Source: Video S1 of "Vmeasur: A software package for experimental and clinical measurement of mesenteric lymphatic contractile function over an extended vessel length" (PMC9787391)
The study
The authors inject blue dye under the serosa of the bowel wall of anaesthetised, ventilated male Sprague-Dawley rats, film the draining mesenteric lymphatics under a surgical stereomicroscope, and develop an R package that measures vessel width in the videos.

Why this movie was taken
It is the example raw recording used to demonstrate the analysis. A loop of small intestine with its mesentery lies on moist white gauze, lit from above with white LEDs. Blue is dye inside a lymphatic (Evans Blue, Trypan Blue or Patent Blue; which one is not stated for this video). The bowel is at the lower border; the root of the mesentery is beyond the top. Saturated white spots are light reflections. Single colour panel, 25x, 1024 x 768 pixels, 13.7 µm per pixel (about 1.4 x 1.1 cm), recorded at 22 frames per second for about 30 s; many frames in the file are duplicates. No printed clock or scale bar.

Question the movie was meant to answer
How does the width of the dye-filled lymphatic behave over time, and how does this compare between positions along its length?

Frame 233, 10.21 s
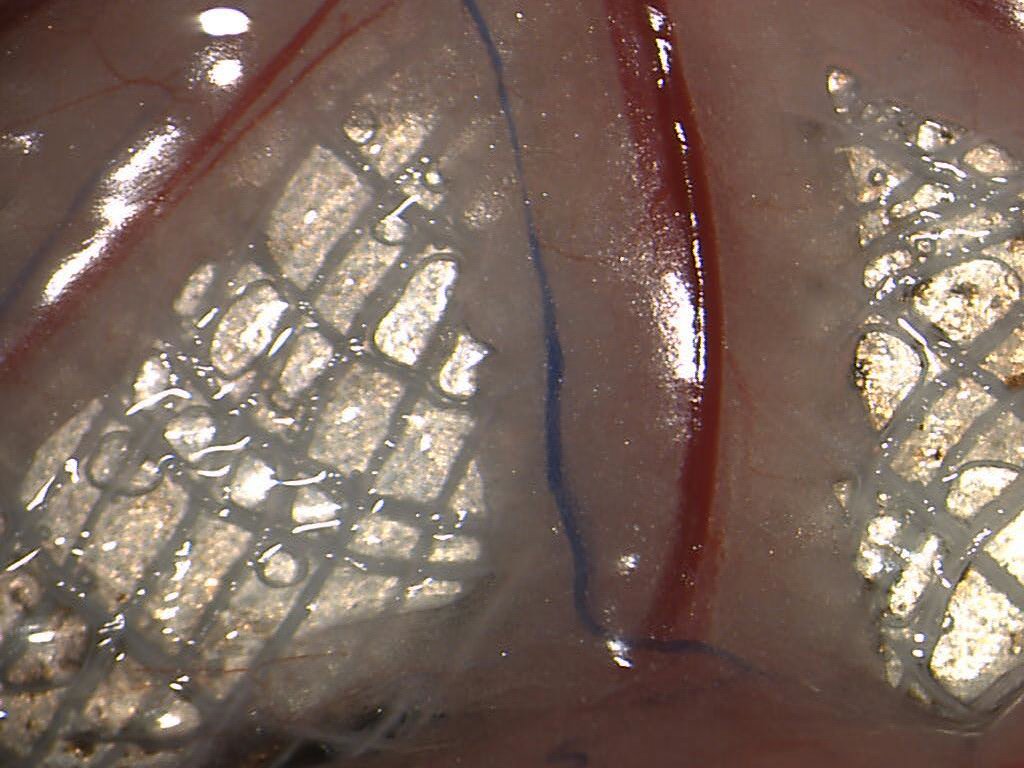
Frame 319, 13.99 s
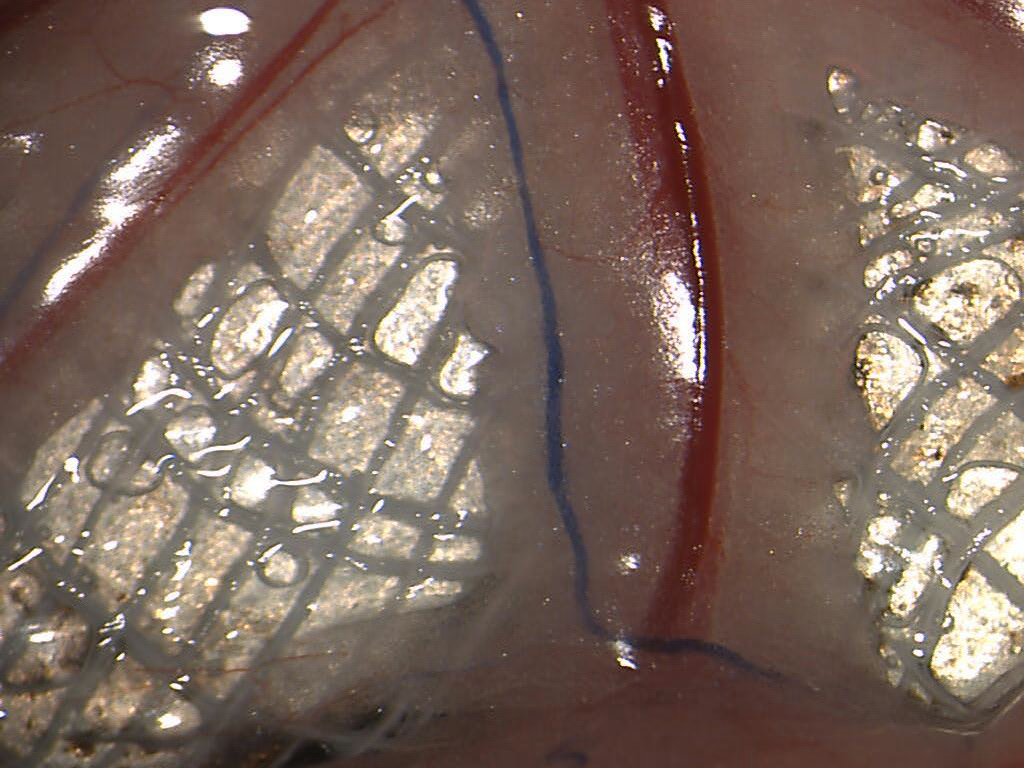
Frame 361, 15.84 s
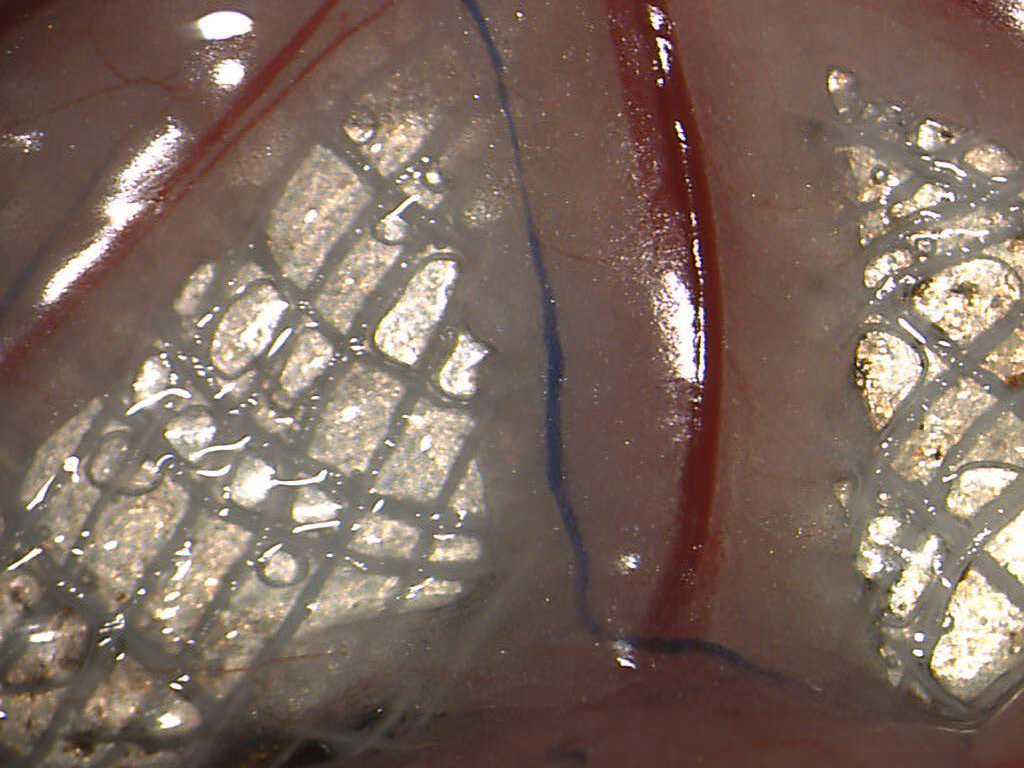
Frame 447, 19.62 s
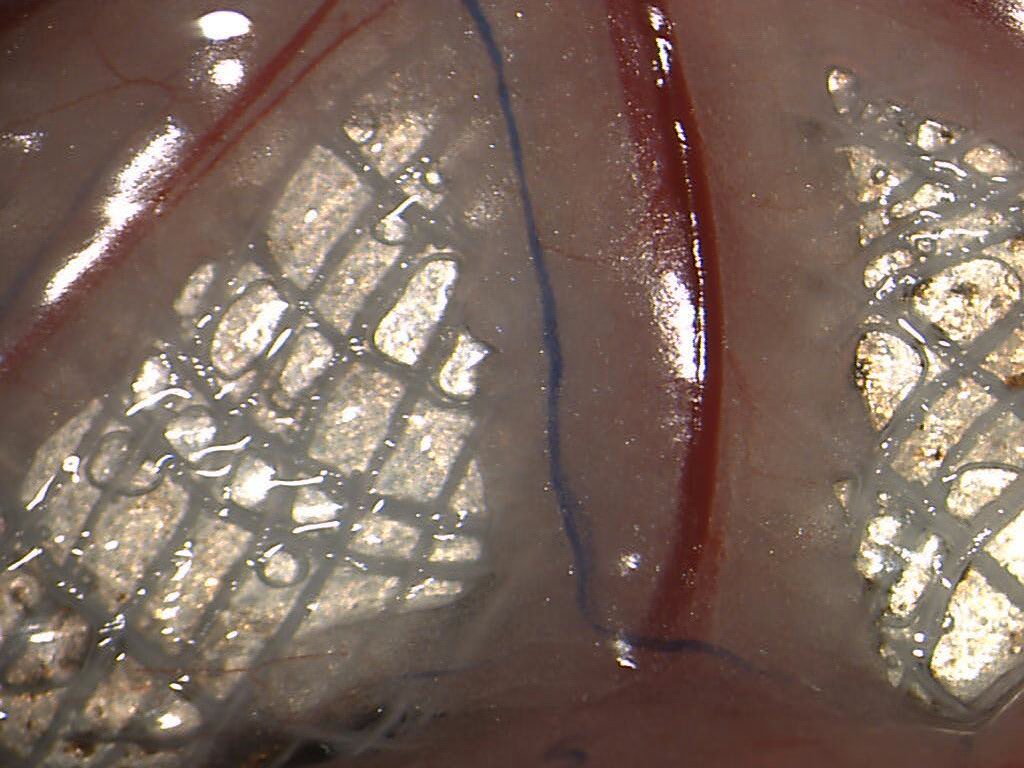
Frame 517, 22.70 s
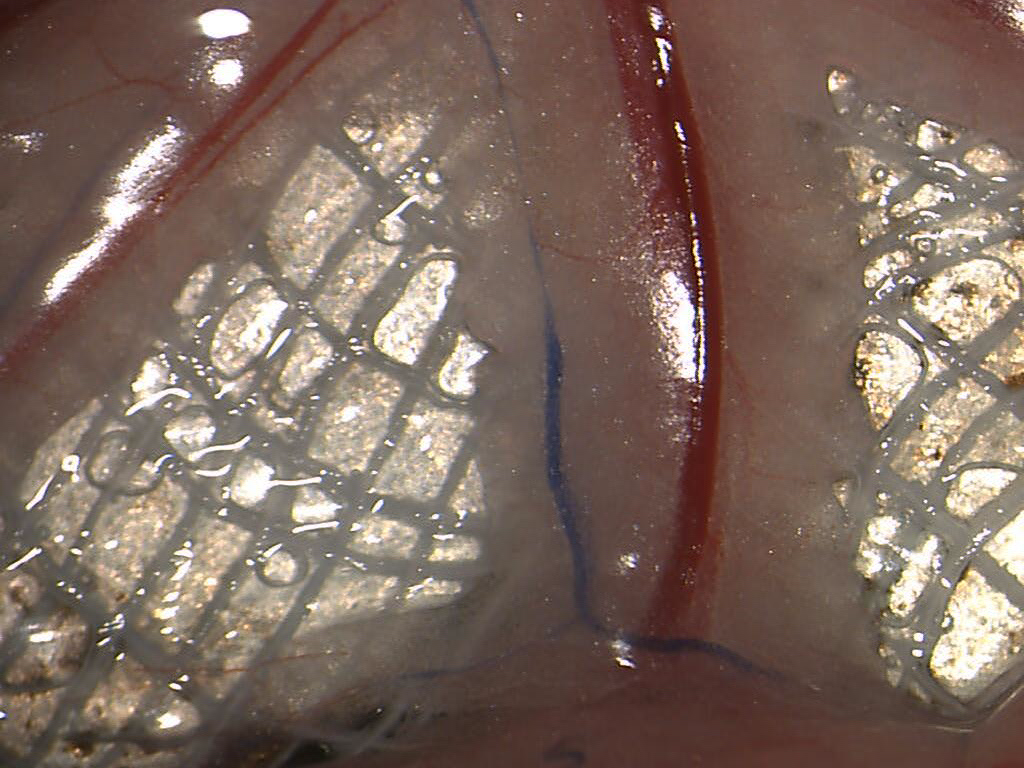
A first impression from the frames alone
One of five contractions passes the bulge and continues bowelward as a slow sequence against the expected flow direction. Seen: in the third systole narrowing appears midway on the root side near 15.4 s, at the bulge near 16.6 s, low in the middle stretch near 17.5 s and along the bowel near 18.4 s. The middle stretch is visibly thinner at 18.8-20.5 s than at 16.3 s and has recovered by 22.3 s. In the first, second and fourth systoles it stays full; the fifth is cut off about a second after onset, too early to judge. The bulge narrows about a second before the root side starts refilling, so drainage into a relaxing chamber cannot easily explain the start. Inference: the path is roughly 6 mm by my estimate from the stated scale, giving about 2 mm/s, slower than the roughly 10 mm/s lymphatic electrical conduction cited in the notes. Delayed triggering from chamber to chamber, with a junction that passes only some beats, would fit both the low speed and the rarity. The slimming of the middle stretch near 1 s may be the tail of an earlier event.

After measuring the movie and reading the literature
One lymphatic squeeze crosses a bulge, running backwards
In one film of one rat, the gut-draining lymph vessel squeezes about every six seconds and most squeezes stop at a bulge, but one was seen to carry on a short way toward the gut, while the only visible parcel of lymph there did not move backwards.

First, what cannot be settled: the film has no calcium signal, pressure or second animal, and it lasts five to six beats. Cause is untested, and the crossing is one filmed event.

A mesenteric lymphatic is a chain of small pumps separated by valves. Here the root-side stretch squeezes every five to six seconds. The first reader thought one squeeze crossed a bulge and crept about 6 mm toward the bowel.

The upper half of that path holds. In 1 of 4 fully filmed squeezes, the third, the bulge and the stretch beyond lose about a fifth of their width. In the other three they change by 5% or less. Counting only early falls, before anything else disturbs the signal, narrowing starts at 15.1 s on the root side, 15.6 s near the junction, 16.0 s at the bulge and about 16.3 s just beyond: 3 mm at roughly 2 mm/s. The middle loses dye while the root side is still emptying; refilling starts only at 17.3-17.7 s. Drainage therefore cannot start it, although it probably deepens it later.

The lower half does not hold. A pale slug of dye-poor lymph is in the lower stretch from 14 s, before the squeeze, and is swept rootward between 17 and 18.3 s, on top of the reported step at 17.5 s. A faint side vessel at the elbow is its likely source (inferred). The bowel segment fades more strongly at 8-10 s with bowel movement and no crossing. The lower middle shows no width loss before 17.2 s.

'One in five' also needs care. An equal slimming is under way at frame 1, so 2 of 5 beats are accompanied by it, but the earlier one has no onset. The second and fourth squeezes narrow the junction more than the third without crossing, and the middle starts almost at once along its length by contrast. A middle chamber with its own slower clock is therefore a serious rival, at about 30% against 55% for a retrograde crossing. No reflux of lymph with the contraction was seen.

The paper's heat map ends at the bulge and plots the start of the event; the passages I read say sections contract at a similar time (Fig 1, a check, shows only the setup). Retrograde and part-way waves are documented in rat mesenteric segments ex vivo (PMC12148206). This is a plausible in vivo instance of known behaviour. Minutes of film, with calcium on both sides of the bulge, would separate passage from coincidence.

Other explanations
1. Middle chamber with its own slower clock, about every 18 s, falling by chance near root beats 0 and 3. FOR: near-simultaneous start along the middle; junction strength does not predict crossing. AGAINST: unbroken onset order up to the bulge. With one filmed onset, chance coincidence cannot be tested. About 30%.
2. Passive emptying into the relaxing root side. AGAINST as the start: middle dye falls from 16 s, root refill begins 17.3-17.7 s. Likely adds to the thinning afterwards. About 8% as main cause.
3. Dilution by dye-poor lymph, probably from a side vessel at the elbow (origin inferred). Accounts for pallor low down from 14 s and likely the sharp dip at 17.5-18.3 s; does not account for FWHM falling at 16 s above it. About 4% for the bulge event; very likely for the claimed low-stretch step.
4. Bowel movement, stretch, focus: probable in the bowel segment; about 2% for the bulge event.

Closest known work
Nearest: PMC12148206 (opened). Rat mesenteric segments with 3-4 valves, ex vivo: 63-77% retrograde waves; waves that fail to conduct the full length, at lower speed, under imposed flow; discontinuous waves with raised outflow pressure. It cites a 50:50 direction mix in rat mesentery in vivo (Zawieja 1993) and variable entrainment between adjacent lymphangions. Left as new: only an in vivo example over several millimetres in which most beats stop at one visible bulge and one passes.
PMC7600536 (opened): mouse popliteal; 92.6% start downstream in vivo; 7-10 mm/s; all control waves conduct fully; cut-off waves in Cx45-deficient vessels. Differs in species, speed and intermittent passage.
PMC9787391 (source, opened): plots the bulge part only.
PMC10692214 (abstract only): model of contraction timing.
PMC1159373 and PMC6771293: tried, not in the open collection, unread.

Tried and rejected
Fixed-threshold width fails where the root side nearly empties and near the elbow glare; FWHM, red absorbance and blue/red contrast were compared instead. Mean FWHM was distorted by outliers, so medians were used. Half-fall timing was partly replaced by early onsets up to 17.2 s, because the slug affects later data. A fixed fall of 15% is not reached beyond arc 312 before 17.2 s, so order there rests on the 5-10% levels. The first Video S2 outline threshold returned zeros; corrected in a check. The 6-mm sequence was rejected below the middle stretch. Systole 5 cannot be judged: the film ends and the whole field moves up to about 5 px after 28 s.

